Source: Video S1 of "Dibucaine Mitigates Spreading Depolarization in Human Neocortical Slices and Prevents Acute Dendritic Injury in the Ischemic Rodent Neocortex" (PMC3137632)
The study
The authors use live slices of human neocortex, from tissue removed during surgery on pediatric patients, to study spreading depolarization under simulated ischemia and to test candidate protective drugs. They also image dendrites in a mouse stroke model.

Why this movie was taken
It is the untreated control, to be compared with drug-pretreated slices from the same patient. A 400 µm coronal slice from a 7-year-old female, in standard ACSF at 34°C and held down by an anchor, is exposed to 100 µM ouabain (a Na+/K+-ATPase blocker, used as chemical ischemia) for 15 min. No fluorescent marker is used: the slice is transilluminated with near-infrared light through a 2.5x objective. Each image averages 128 video frames taken at 30 Hz, and the control image is subtracted, so the picture shows change in light transmittance (LT). Pseudocolor runs from blue towards yellow for increasing LT, which the authors read as cell swelling. Single panel; printed clock in minutes, 0 = start of ouabain exposure; frames about 4.3 s apart. Scale bar 1 mm.

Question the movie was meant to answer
Does light transmittance change during ouabain exposure and, if so, when, where and how?

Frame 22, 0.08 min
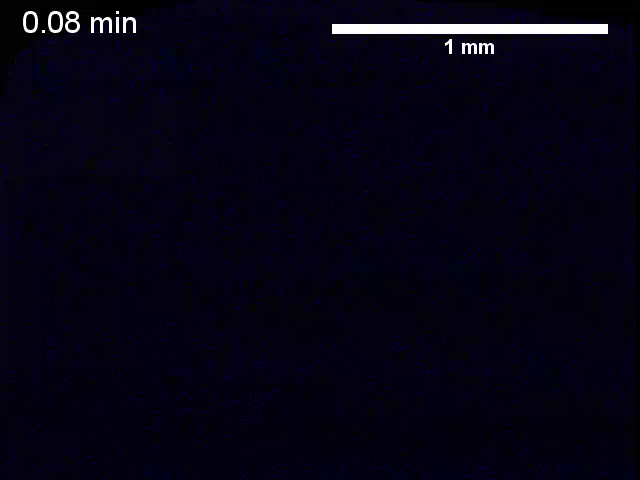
This slice keeps a block of a child's neocortex alive: pyramidal neurons and interneurons, their dendrites and synapses, and the astrocytes around them. The curved tissue margin is probably the pial surface, with deeper layers below, though no layers can be told apart here. These cells hold their resting potential and volume largely through the Na+/K+-ATPase, which exports the Na+ that leaks in and recovers K+. Ouabain blocks this pump directly, mimicking the pump failure of ischemia while oxygen and glucose are still supplied.

As the pump fails, K+ should build up outside the cells and neurons should slowly depolarize. In rodent cortex, such tissue can abruptly lose its ion gradients in a wave of spreading depolarization; Na+, Cl- and water then enter, and swollen cells and processes scatter less light. The experiment asks whether human gray matter does the same.

At 0.08 min, about 5 s into exposure, the cortex is still at baseline: transmittance barely differs from the control image anywhere, and the faint mottling revealed by brightening has no front or focus, so it is best read as noise. Ouabain has probably hardly penetrated the 400 µm slice, and any early ionic drift would not yet show as swelling.

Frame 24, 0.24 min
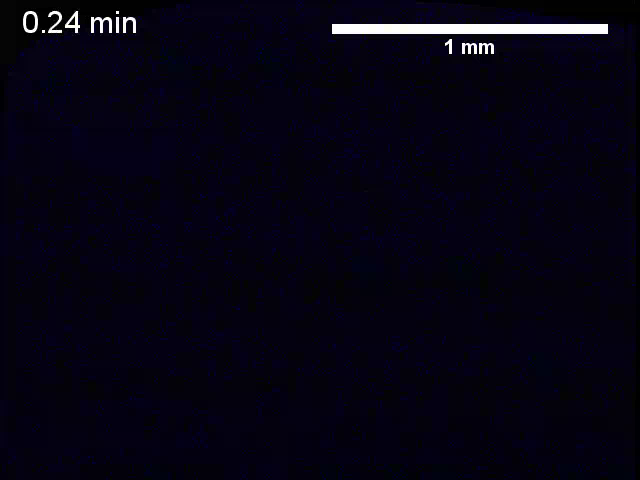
The cortex is still holding its volume about 14 s into ouabain: transmittance stays at control level throughout the gray matter, with no focus, front or layer standing out. The slight overall dimming midway partly reverses by 0.24 min, so it is flicker rather than cell shrinkage, and the few faint spots stay in the same places without growing, which argues against sites where swelling is starting.

This silence does not show that the pumps are still working. Ouabain must diffuse in from the slice faces and bind, and even once pumps are blocked, cells can run for a while on their stored ion gradients. Probably K+ is only beginning to creep up outside the cells, with astrocytes still able to take up some of it. Such early drift would be nearly invisible here, because transmittance reports swelling rather than membrane potential.

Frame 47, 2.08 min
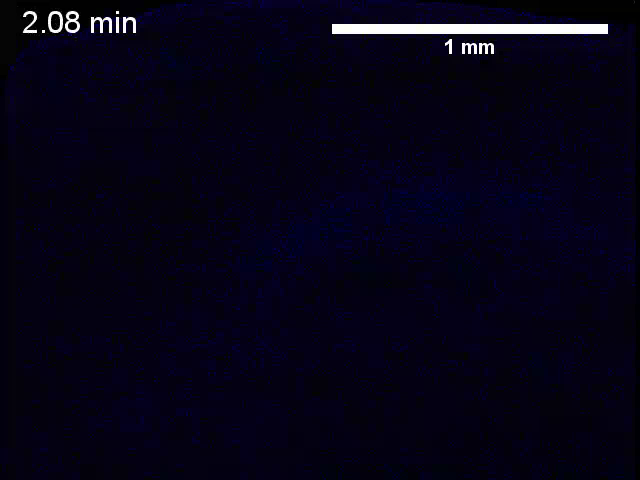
The cortex is starting to lose volume control, first in a band part-way into the gray matter. From about 0.9 min a faint, broad rise in transmittance appears roughly 0.7 mm below the presumed pial margin, and by 2.08 min it has become an arc about 1 mm long that bends roughly with that margin, with a weaker limb running deeper along one side. This is the first change that outgrows the flicker.

The band strengthens over more than a minute with little travel, so this looks like slow local swelling rather than a propagating depolarization front. With pumps blocked throughout, this tissue probably reaches its limit first because dense dendrites and synapses release K+ faster than astrocytes can clear it. At this depth it is probably layer II/III, though layers are not marked. Astrocytes taking up K+ and water, or neurons beginning to gain Na+ and Cl-, could both swell; transmittance cannot separate them. Slight slice flexing remains possible while the signal is this weak.

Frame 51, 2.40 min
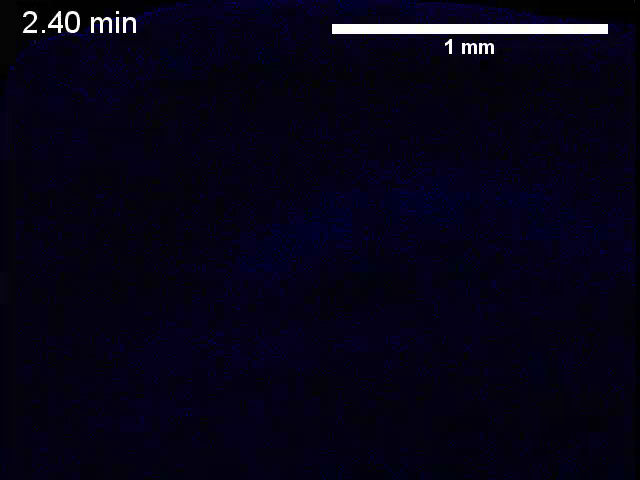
The swelling is strengthening along the same band, and its flank is now catching up with its crest. Over these 19 s, the scattered patches where the arc bends deeper merge into a continuous stretch about 0.4 mm long, while the crest changes little. The opposite end extends slightly deeper, and the weak deep limb becomes a little more distinct, though that change is close to the flicker.

Neighbouring tissue at similar depth is probably nearing the same limit, as K+ and perhaps glutamate build up between cells that can no longer restore their gradients. Spreading depolarization in other cortex preparations travels a few millimetres per minute, so a front could have crossed most of a millimetre by now. This arc's ends move far less, and it does not advance toward the pial side. That favours gradual, uneven local swelling, although a front just igniting cannot be excluded. Continued growth in one place makes random flicker less likely, but not slow slice flexing.

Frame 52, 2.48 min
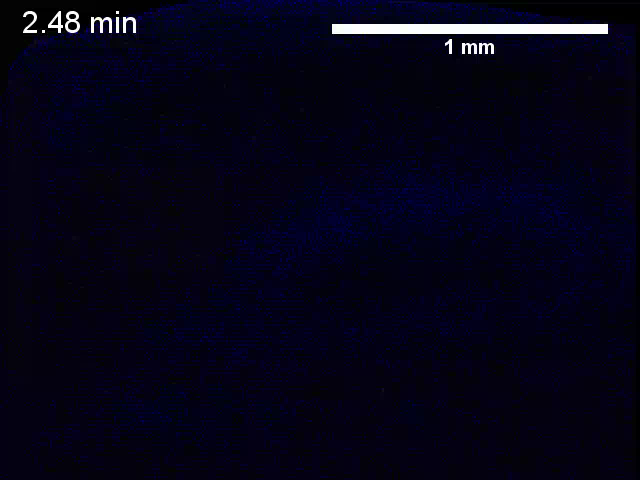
The same band of cortex is still swelling in place, and no depolarization front has visibly left it. In these 5 s the arc becomes more continuous along its length, and its deep limb now reads as a patchy extension of it. The crest nevertheless stays about 0.7 mm below the presumed pial margin, whereas a front moving at the few millimetres per minute known from other cortex would have shifted by roughly 0.15 mm or more.

The picture's grain changed across the whole field at once, so much of this sharpening may be image encoding rather than new swelling. The shape is still informative: tissue on both sides of the arc remains closer to control, so cells in this band are probably gaining water before their neighbours, as K+ accumulates around them. The brighter pial rim appeared with that same field-wide change and could also reflect slight edge movement, so it is not evidence of a second swelling site.

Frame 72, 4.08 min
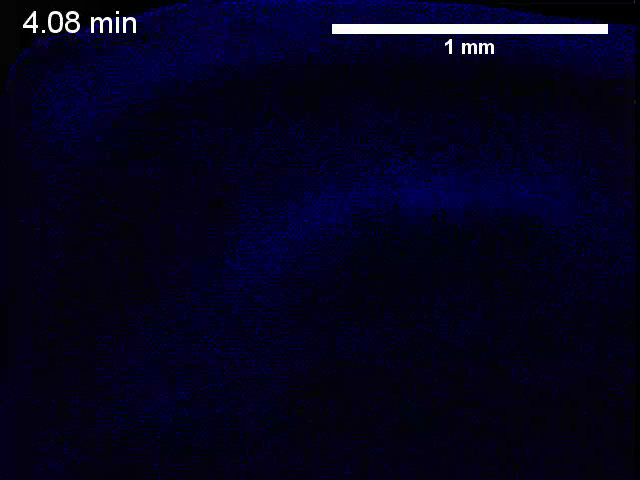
The cortex is now losing volume control in two separate strata, and swelling is accelerating in both. The deeper arc stays about 0.7 mm below the presumed pia but strengthens, slowly until about 3.5 min and then faster, with a sharp gain along its crest in the last 14 s. A second band under the pial margin grows steadily from about 3 min to roughly 0.2 mm thick, so the rim I dismissed earlier now looks like a real swelling site: edge movement alone would more likely give a thin line.

The tissue between them stays near control, so neither band has spread into the other. The outer band is probably layer I, where apical dendritic tufts and subpial astrocytes are dense; this pattern suggests layers differ in how fast K+ builds up or water enters. The crest's late acceleration could mean neurons there are nearing the regenerative inward current of spreading depolarization, but no front is travelling yet.

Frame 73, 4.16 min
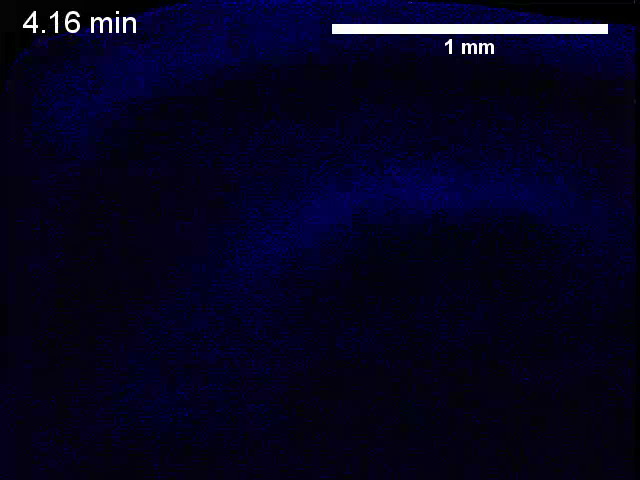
The deeper band is still gaining water in place, and it does so along its whole length. Over these 5 s the crest and the shoulder where the arc bends deeper rise by similar small amounts, so the late acceleration is continuing rather than confined to the crest. The two now form one continuous stretch, although the shoulder remains clearly weaker. Part of the fine pattern may be image encoding, which limits how much to read into one such step.

The shoulder could have been recruited along the layer by K+ or glutamate from the crest. However, it had already been swelling for about two minutes, so it is more likely reaching the same limit slightly later. A depolarization front should invade fresh tissue, yet the cortex between this band and the subpial one is only just starting to lift from control, and the subpial band also edges up at a modest pace. Rises in all of these places at once fit pump failure acting throughout the tissue, with some layers nearer their limit. The neurons here may be close to ignition, but these frames do not show it.

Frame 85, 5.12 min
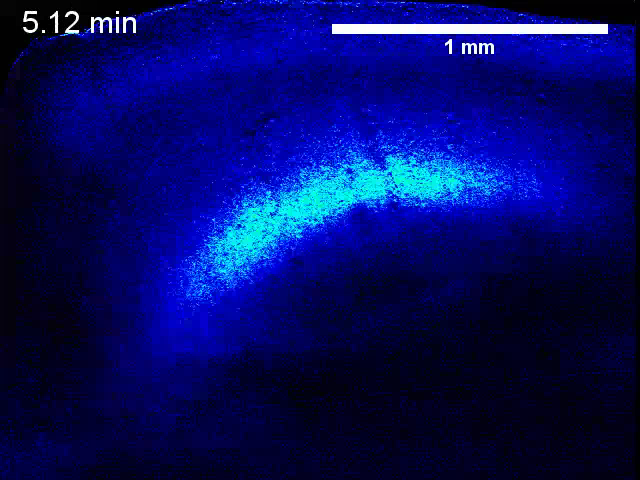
The primed band appears to have ignited: after minutes of slow swelling, its cells are now gaining water within seconds, the pace expected of spreading depolarization. Swelling builds gradually until about 4.6 min, quickens by 4.8 min, then surges between 4.96 and 5.12 min until about 1.2 mm of the arc is involved. Patchy pixels crossing a step in the color scale may exaggerate the jump, but neighbouring tissue also rises.

Probably K+ and glutamate have depolarized neurons enough to open a self-reinforcing inward current, with Na+, Cl- and water following into dendrites and cell bodies. The strong rise first covers most of a millimetre of crest and shoulder within one 5 s step, as expected where ouabain has brought the middle of the band near threshold; a wave from one point would light that stretch in sequence. Both ends of the band then join in the next step, so recruitment along the layer is also likely. Tissue on the pial side is beginning to rise, but no detached front crosses it yet, and the subpial band strengthens only modestly. Without electrical recording, depolarization remains inferred.

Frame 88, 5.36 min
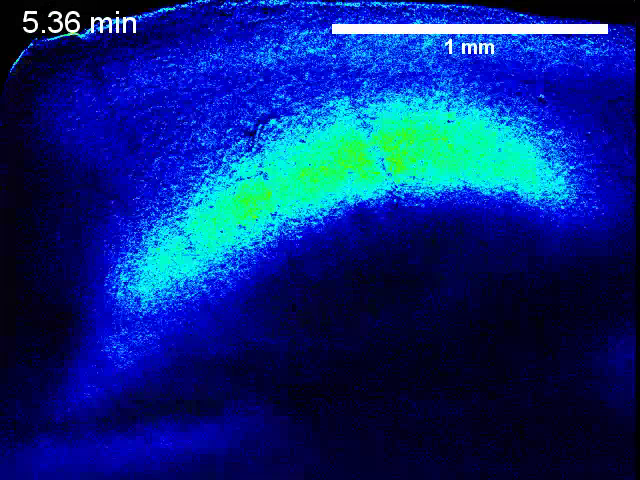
The swelling is now spreading through the gray matter as spreading depolarization would, recruiting fresh tissue toward the pia and along the layer. In about 14 s the arc's pial edge advances nearly 0.2 mm, its strongest swelling also shifts pia-ward, and both ends lengthen by a few tenths of a millimetre. That is roughly 1 to 2 mm/min along the layer, somewhat slower toward the pia. General brightening of a fixed band should widen both edges, yet the deep edge holds still.

Probably K+ and glutamate from depolarized cells push primed neighbours past threshold, while deeper tissue resists, perhaps because it has fewer synapses and dendrites or clears K+ better. The core keeps gaining transmittance, so water entry there continues behind the front. The subpial band strengthens too, and the gap between the strata, near control until recently, begins to fill. A faint, separate streak also rises deeper, possibly another stretch of cortex igniting on its own.

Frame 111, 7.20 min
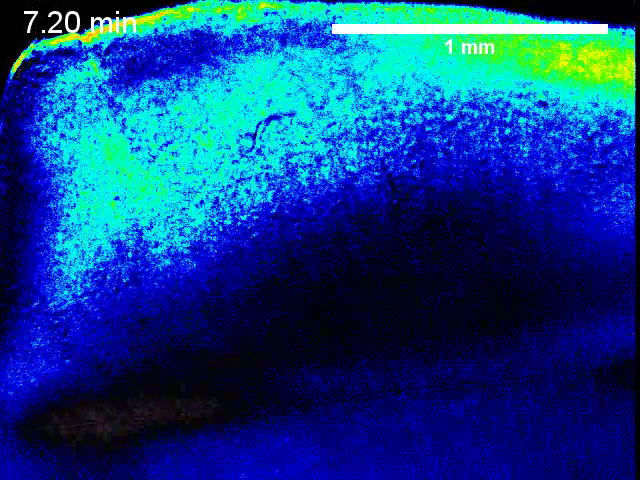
A spreading depolarization has probably now swept the superficial gray matter, and its swelling signal is already fading behind it. Between 5.36 and 5.68 min transmittance surges across the gap to the pia and along the layer, at roughly 1 mm/min or more, peaking in outer cortex rather than the ignition band. By 6.0 min the flank ignites too. Tissue just below the arc stays near control and the deepest tissue in view rises only modestly and diffusely, so the strong wave keeps to superficial layers. Rat barrel cortex behaves comparably under oxygen-glucose deprivation: depolarization starts in layer 4, yet transmittance rises most in layer 2/3 (PMC5736969).

Transmittance then falls first in the original arc, then more widely; by 7.20 min the arc and a patch beneath the pia have dropped to roughly a quarter of their peak on the color scale, still above control, although part of the subpial band stays high. With pumps blocked, restored volume is unlikely. In rodent slices given the same ouabain dose, a transmittance front is likewise followed by a fall, attributed to beaded dendrites scattering light (PMC4011844), which could mask persistent swelling; single dendrites are not resolved here.

The deep streak I suspected of igniting did not surge; it fades slowly, while tissue beside it drops, perhaps below control, which could reflect scattering or slice flexing.

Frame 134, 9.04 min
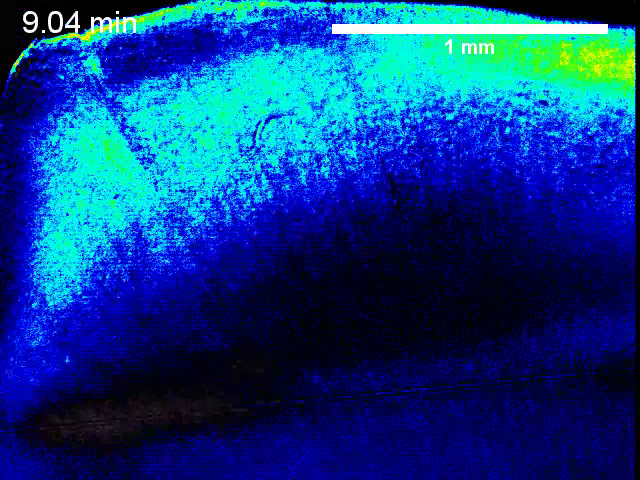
The cortex has entered a slow aftermath: no second front crosses it, and the superficial swelling signal largely persists. The quick fading has nearly stopped: the middle of the swollen zone holds roughly steady, while transmittance drops mainly at its edges. The low-signal patch beneath the pia extends along the layer into a band approaching 1 mm long, and the zone's deep edge recedes slightly. On the flank, cells nearest the pia also lose signal as deeper tissue gains modestly, over more than a minute rather than in a surge.

Without working pumps, depolarized neurons probably cannot rebuild the gradients needed to ignite again. The subpial loss could reflect dendritic beading in layer I, where fine apical tufts would be vulnerable, but real volume recovery or distortion cannot be excluded. A straight dark line crossing the flank and a doubled vessel-like contour suggest that tissue has shifted against the control image, so small local changes deserve caution. Deep tissue remains low, with no sign of late ignition.

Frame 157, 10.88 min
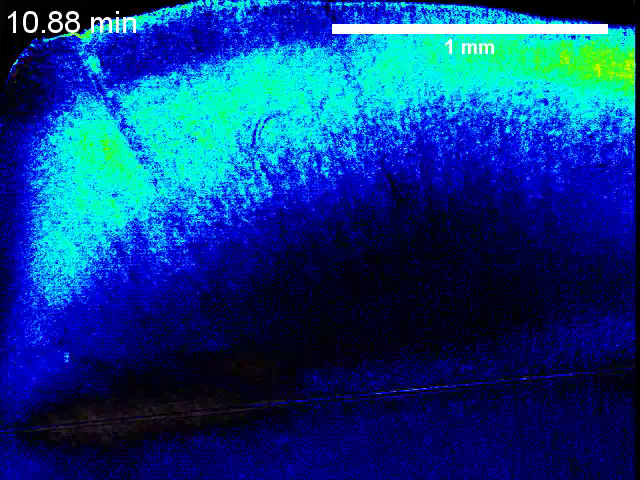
The middle of the superficial cortex is still slowly gaining water, or at least transmitting more light, without a new depolarization wave. Between 9.04 and 10.88 min the middle of the swollen zone fills in more evenly and the flank's strongest patch enlarges. These gains are only a few percent and build over nearly two minutes, unlike the earlier surge. The deep edge holds almost still. With pumps blocked, cells probably remain depolarized, and Na+ and Cl- entering against fixed intracellular anions would keep drawing in water.

The borders behave differently: the thin rim still raised directly under the pia loses much of its signal, the flank's outer corner drops further, and the brightest cortex at the far end of the layer also slips, so the strata keep diverging. Beading of fine layer I dendrites, raising scatter, remains a plausible but unresolved explanation. Faint streaks across the zone's deep edge run roughly perpendicular to the layers, perhaps following bundled apical dendrites. A line in deep tissue sharpens, probably a shifting anchor thread, so slight slice movement could contribute to these small changes. Most deep cortex still shows no swelling.

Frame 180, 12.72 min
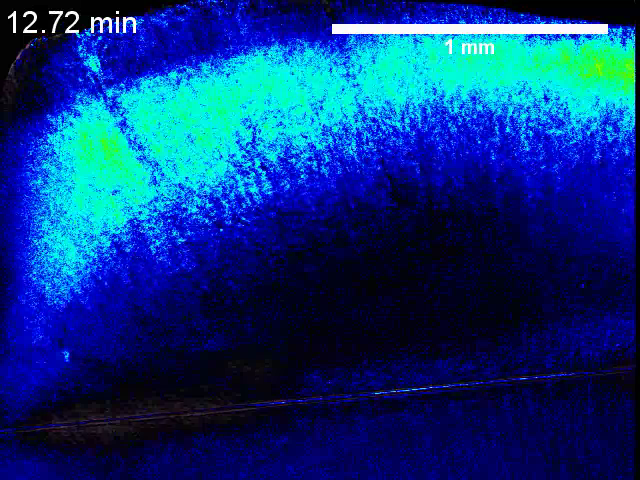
The superficial cortex is holding a swollen plateau that is slowly thinning at its margins, again with no second wave. From 10.88 to 12.72 min the middle of the zone and the flank's strongest patch stay about as high as before, while the deep edge and the flank's deep tail fade slightly. The far end of the layer, until now the highest part, loses noticeably more. The slow gain I described has therefore levelled off. With pumps blocked, the persistent signal fits cells that remain depolarized and waterlogged, probably near the limit of further Na+, Cl- and water entry.

The clearest loss is at the pia: the remaining thin rim, still moderately raised at 10.88 min, fades gradually toward control, and the flank's outer corner stays close to it. Fine layer I dendrites could be beading and scattering more light, so this loss need not mean recovery. However, the rim is also where a slight edge shift would matter most, and the anchor-like line sharpens again, so movement may contribute. Deep cortex still shows no ignition.

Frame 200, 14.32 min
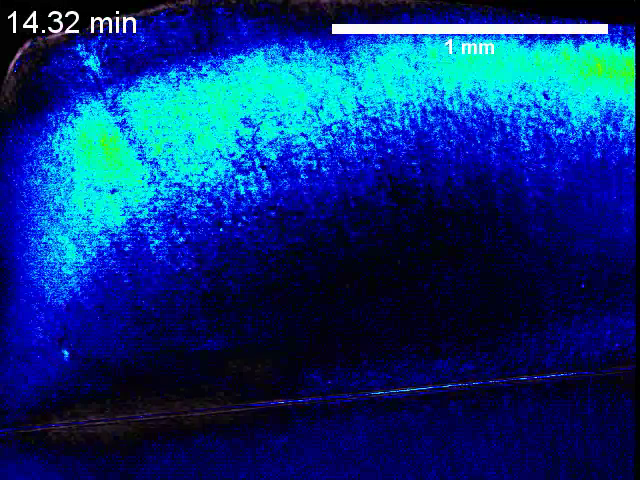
The superficial cortex stays swollen as the 15 min exposure nears its end, but the signal keeps thinning slowly at the edges. From 12.72 to 14.32 min the middle of the zone and the core on the flank hold nearly steady, while the core at the far end of the layer continues to decline slowly. The deep edge becomes more ragged and draws back slightly toward the pia, the flank's outer side and deep tail fade, and the subpial rim sinks close to control. These losses build gradually and no new front crosses the tissue, so this is not another depolarization.

With pumps blocked, cells in the cores probably remain depolarized and waterlogged. Marginal loss could mean that dendrites there are beading and scattering more light, masking swelling, rather than cells regaining volume. However, the slice's outer contour sharpens at the pial corner, suggesting that tissue has shifted slightly against the control image; movement may contribute, especially near that corner. Most deep cortex in view stays low, so the strong response remains confined to superficial gray matter.

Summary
Cortical neurons and astrocytes depend on the Na+/K+-ATPase to keep their ion gradients and volume, and ouabain removes that support. The cortex stayed near baseline until about 0.9 min, when a band roughly 0.7 mm below the presumed pia began swelling slowly. A separate subpial band followed from about 3 min. Probably K+ and glutamate were building up outside cells as stored gradients ran down. Between 4.96 and 5.12 min the deeper band surged along about 1.2 mm, its middle first and its ends just after. By 5.68 min the rise had spread to the pia and along the layer, with the flank following by 6.0 min. This fits spreading depolarization, with Na+, Cl- and water entering neurons, although voltage was not recorded. From about 5.4 min the signal fell in the original band, then in parts of the subpial cortex, while the superficial cortex between them settled at a lower but steady plateau to 14.32 min. No second wave appeared, and deep tissue in view never showed a strong rise. Falling signal need not mean recovery, because beaded dendrites can scatter more light.

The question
Yes: transmittance changes, and the movie answers when, where and how fairly clearly. Slow, local increases come first (2.08 to 4.16 min), then an abrupt surge in the primed band (5.12 min), spread toward the pia and along the layer at roughly 1 to 2 mm/min (5.36 to 5.68 min), a partial fall, and a long superficial plateau with losses at its borders (9.04 to 14.32 min). The speed matches the 1.7 mm/min reported along layer 4 of ischemic rat cortex (PMC5736969). The movie answers only partly what the change means: swelling and depolarization are inferred, dendritic damage is unresolved, and slice movement complicates late changes near the pia and anchor-like thread. One slice cannot show how typical the response is, and without a no-ouabain control it cannot establish the cause; the two dibucaine-treated slices from this patient also received ouabain, and their rises came later and looked weaker.

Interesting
1. Ignition began in one band after minutes of slow swelling, and most of a millimetre of it surged together before the ends were recruited. Its cells, probably layer II/III, may clear K+ poorly or have dense excitatory input. In the dibucaine-treated slices the rise began in separate patches, so the site may vary. Confidence is moderate for the site in this slice, low for the cause. Test with K+-selective and voltage electrodes at several depths, then layer staining.

2. The band that ignited first later fell to about a fifth of its peak on the color scale, while cortex closer to the pia kept a plateau. Early-depolarized dendrites may bead and scatter light, or cells there may regain volume. Confidence is high in the decline, low in either explanation. Test with two-photon imaging of filled neurons alongside transmittance.

3. The wave largely spared the deeper tissue in view. Deep layers may resist depolarization through different pump isoforms, glial clearance or synapse density, but myelin masking the signal could look similar. The view reaches only about 1.7 mm below the pia, and human cortex is 1.8 to 4.5 mm thick (PMC7159250), so the deepest layers may lie outside it. Confidence is moderate for the pattern. Test with deep-layer recordings, focal KCl and post hoc layer and myelin staining.

